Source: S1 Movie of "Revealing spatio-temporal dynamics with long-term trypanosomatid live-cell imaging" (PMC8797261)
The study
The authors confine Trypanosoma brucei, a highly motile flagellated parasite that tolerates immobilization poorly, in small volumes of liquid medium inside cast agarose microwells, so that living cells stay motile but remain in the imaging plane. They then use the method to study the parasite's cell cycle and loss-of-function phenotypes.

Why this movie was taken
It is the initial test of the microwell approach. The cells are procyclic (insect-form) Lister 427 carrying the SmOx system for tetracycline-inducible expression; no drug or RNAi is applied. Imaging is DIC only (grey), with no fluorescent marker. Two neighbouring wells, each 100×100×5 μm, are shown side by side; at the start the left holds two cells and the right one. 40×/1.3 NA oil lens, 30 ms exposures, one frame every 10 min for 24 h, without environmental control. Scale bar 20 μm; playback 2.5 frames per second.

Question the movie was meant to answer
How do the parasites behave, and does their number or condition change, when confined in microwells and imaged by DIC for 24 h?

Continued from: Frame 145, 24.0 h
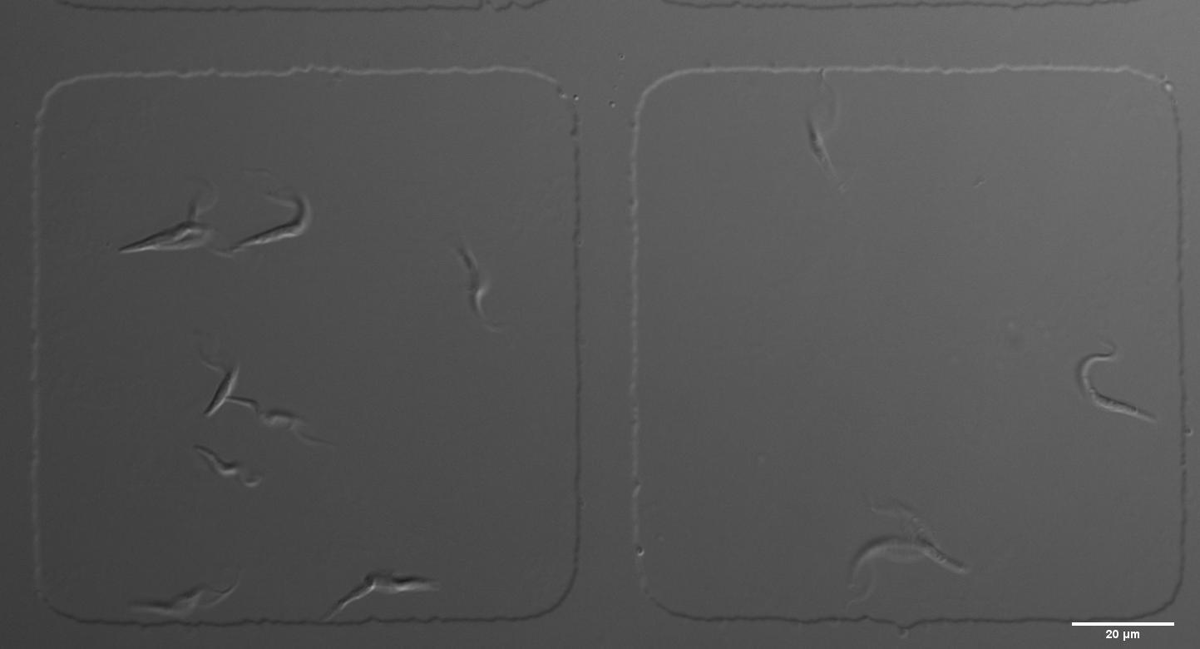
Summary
Each procyclic *T. brucei* swims by beating its attached flagellum, which bends the flexible body. Known from other work, it builds a second flagellum, duplicates kinetoplast and nucleus, then cleaves lengthwise from the flagellar end. Three founders, two in the first well and one in the second, kept both processes going for 24 h. The first well reached three cells by 0.7 h, four between about 6.5 and 8.2 h, six by 11.3 h, seven by 18.0 h and eight by about 20.2 h. The second reached two by 2.5 h, four by 15.3 h, and probably still held four at 24 h. Most divisions are inferred from counts and forked or thin-waisted shapes, because the furrows were not resolved; free cells also meet end to end, so joined shapes alone are weak evidence. The second well, a single lineage, gives the firmest cycle length, about 13 h, during which each sister's outline grew about one and a half times. Most cells repeatedly left tangles, rebent and crossed their wells, but some were held for a time by the flagellum tip at a wall.

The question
The movie answers largely yes: confined parasites keep swimming and dividing, and number rises from three (0.0 h) to about eight (12.2 h), eleven (18.0 h) and probably twelve (24.0 h). The 24.0 h total is eleven if the double-tailed body in the second well is a single cell. No cell visibly rounded up, lysed or stopped beating. One cell in the second well, however, stayed anchored at one wall spot from 20.3 h to the end, and a founder in the first well was anchored from 0.0 to 1.3 h. Condition is answered only partly. Ten-minute intervals do not measure swimming speed or beat, DIC does not report kinetoplast, nuclear or metabolic state, and two wells without an unconfined or unimaged control cannot show whether growth was normal.

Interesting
Tethered cells pivoted about a fixed flagellum tip while the body kept beating. The tip may adhere, as attaching stages of related trypanosomatids do by the flagellum [PMC11520290], or be caught at the agarose edge. Confidence is high for the tether, low for its cause. Faster imaging, coated walls and flagellar-membrane labelling would separate these.

The second well's sisters touched in about a third of frames between 2.5 and 15.2 h, sometimes for 50 min; overlaying separated cells from different times gives contact in only about 5%. Brief adhesion, tangled flagella or following along walls are candidates. Confidence is moderate for the excess, low for the cause. Tracking unrelated pairs beside sisters would test it.

The cycle was roughly 11–13 h, longer than the 8.5 h reported for procyclic cultures [PMC5730572]. A single founder's daughters in the authors' other 24 h movie of this line, in a well of the same size, divided about 9 h after their birth, so confinement alone need not slow them. A cool room is my first guess; light exposure, limited medium or variation between cells are alternatives. Confidence is moderate for the length, low for the cause. Comparing wells at 28 °C, at varied exposures and beside flask cultures would separate these.

The second well's sisters divided within about ten minutes of each other (15.2–15.3 h), and two cells of the first well, perhaps sisters, did so near 11.3 h. Other work found no difference in G1 length between old- and new-flagellum daughters [PMC6771564], which fits. Lineage tracking across many single-founder wells would test it.

